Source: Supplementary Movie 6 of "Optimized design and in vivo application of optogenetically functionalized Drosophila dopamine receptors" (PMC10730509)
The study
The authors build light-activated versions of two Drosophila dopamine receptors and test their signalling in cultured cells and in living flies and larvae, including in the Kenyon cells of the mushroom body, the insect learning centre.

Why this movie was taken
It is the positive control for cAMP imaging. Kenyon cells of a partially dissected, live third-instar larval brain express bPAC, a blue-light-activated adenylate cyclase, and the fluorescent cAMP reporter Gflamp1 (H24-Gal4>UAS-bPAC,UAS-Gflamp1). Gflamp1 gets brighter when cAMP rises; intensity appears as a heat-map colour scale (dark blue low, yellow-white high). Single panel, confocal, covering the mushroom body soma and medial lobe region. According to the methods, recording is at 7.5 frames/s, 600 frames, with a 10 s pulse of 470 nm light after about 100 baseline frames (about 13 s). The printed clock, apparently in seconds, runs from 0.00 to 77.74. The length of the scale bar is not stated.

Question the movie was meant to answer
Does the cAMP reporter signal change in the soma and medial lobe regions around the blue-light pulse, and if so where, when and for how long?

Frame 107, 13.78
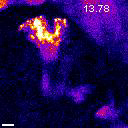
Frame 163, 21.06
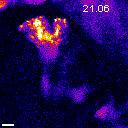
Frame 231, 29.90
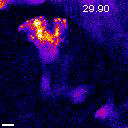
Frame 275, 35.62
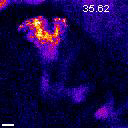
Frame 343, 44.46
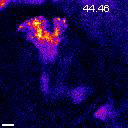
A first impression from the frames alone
Tissue outside the Kenyon cell cluster has the largest relative rise and seems to decay with similar kinetics to the somata. Seen: almost dark tissue beyond the cluster more than doubles in brightness when imaging resumes, with a sharp anatomical border, while the neuropil between somata and lobes stays dark. It fades to its starting level by about 60 s. My notes called this fade faster than that of the somata. Taken as excess over baseline, however, about two-thirds remains in both at 21.06, and somewhat under half at 29.90, using the rounded display-scale values. A direct optical effect should end with the light. Inference: these cells may carry bPAC and Gflamp1 at low level outside the intended Kenyon cells, with low resting cAMP and so a large relative response. Other options are signal passing from Kenyon cells, light-induced autofluorescence that relaxes slowly, or a focus change during the pause. If it is off-target expression, behavioural effects obtained with this driver need care.

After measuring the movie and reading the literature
Tissue beside learning centre also lights up
In one fly larval brain, a blue flash meant to raise a signalling molecule in learning-centre cells also made a dim neighbouring tissue brighten proportionally two to three times more and fade over about half a minute, perhaps because it too carries the light-driven enzyme and the reporter.

The deciding tests, the same pulse without bPAC or with a cAMP-insensitive reporter, are not in the material, so the cause remains untested. What follows is from one brain and one pulse.

The movie is the positive control for cAMP imaging in larval Kenyon cells. The first reader saw tissue beyond the Kenyon cell cluster, across a dark gap, brighten most in relative terms. That is correct with one correction. With colours inverted, two parts of the tissue rise by 103% and 175%, against 52-59% for somata and 15% for the lobe; dark neuropil and gap do not rise. All 21 tissue tiles rise by more than 52%, and 927 of 1027 tissue pixels exceed the median unsaturated soma pixel, so saturation is not the reason. The correction: small blobs on the top edge rise 111-169%, so the tissue is not unique.

The decay is similar to that of the somata at first. Twenty seconds after imaging resumes, tiles retain a median 0.33 of their excess (0.11-0.39) and somata 0.28. Free fits differ, 25 s against 43-47 s, but bleaching affects them; with bleaching they are 23-35 s and 33-40 s. Equal kinetics are not shown.

Is it optical? The pulse falls inside frame 106 and is unrecorded. The border stays within half a pixel and one fixed pattern explains 99.7% of the decay, which argues against focus change. The rise far exceeds the starting level, so bleach recovery is not enough. In Movie 7, with an opto-receptor in place of bPAC, 0 of 40 dim tiles respond while the lobe does. This argues against a general light effect, but the tissues may differ, and an opto-receptor response could have been expected if H24 acted there.

Co-expression of bPAC and Gflamp1 in this tissue is the best reading (about 60%, inference); slow autofluorescence or photochemistry is the main rival (about 22%). Response and resting brightness are uncorrelated, so baseline may include unrelated fluorescence, and low resting cAMP is only a guess. Tissue identity is unknown.

The paper plots only soma and lobe; the figures opened show no H24 stain beyond the mushroom body and no bPAC-free control. H24 is described as Kenyon cells plus a few nerve cord cells, and unintended Gal4 activity is well known. This is an unreported, single instance of a familiar problem.

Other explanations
1. Light-induced autofluorescence or reporter photochemistry that relaxes slowly (about 22%). For: broad haze without cells; response pattern unlike baseline; faster free-offset decay than somata. Against: early decay close to somata; 0 of 40 Movie 7 tiles respond. Not excluded, because the Movie 7 tissue may be a different one.
2. cAMP or a transmitter passing from Kenyon cells to reporter-bearing tissue (about 6%). Against: dark gap, and a relative rise larger than the source. Onset order cannot be tested because the pulse is unrecorded.
3. Focus change or movement in the pause (about 6%). Against: border stable to 0.5 px, 99.7% one-pattern decay, soma texture before/after r=0.97. For: baseline-to-peak tissue texture correlates only 0.45-0.48.
4. Recovery from bleaching in the 10 s laser pause (about 3%). Tissue falls before the pulse (18.6 to about 15.3) but then reaches 34-45, far above its start.
5. Residual LED light or scatter from somata (about 3%). Against: dark regions do not rise; scatter would carry the smaller soma rise.

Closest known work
NEAREST: PMC6629635 (passages opened): same H24-Gal4 in larvae, described as nearly all Kenyon cells plus a few ventral nerve cord cells; other drivers were used to exclude effects outside the mushroom body. Differs: no bPAC or cAMP imaging, no such tissue in the passages read. What is left as new: a light-evoked rise outside the Kenyon cells with H24, in one brain.
PMC12071433 (passages opened): many P{GawB} drivers are active in larval salivary glands. Same kind of cause; other driver, no light response.
PMC5383858 (passages opened): neural Gal4 enhancers ectopically active in epithelia. Same kind; not H24.
PMC8522238 (passages opened): bPAC dark activity in larval neurons; current half-decay about 10 s in hippocampal neurons. Same enzyme; no off-target tissue.
PMC9468011 (passages opened): Gflamp1 in fly Kenyon cells with 30Y-Gal4; no bPAC in the passages read.
PMC3779816 (opened): keyword search for H24 and bPAC found no match.
Searches returned no report of this response.

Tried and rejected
Duplicated frames (none). Saturation as cause of the smaller soma rise: unsaturated pixels rank the same. Drift and border movement. Bleach recovery. LED leak and scatter. A firm decay difference: large in free-offset fits, reduced when bleaching is modelled, so neither equality nor difference is claimed. Low resting cAMP: not testable. Identifying the tissue by shape: not possible at 128 x 128 pixels. Movie 7 as a decisive control: rejected, because the tissue match is unproven.

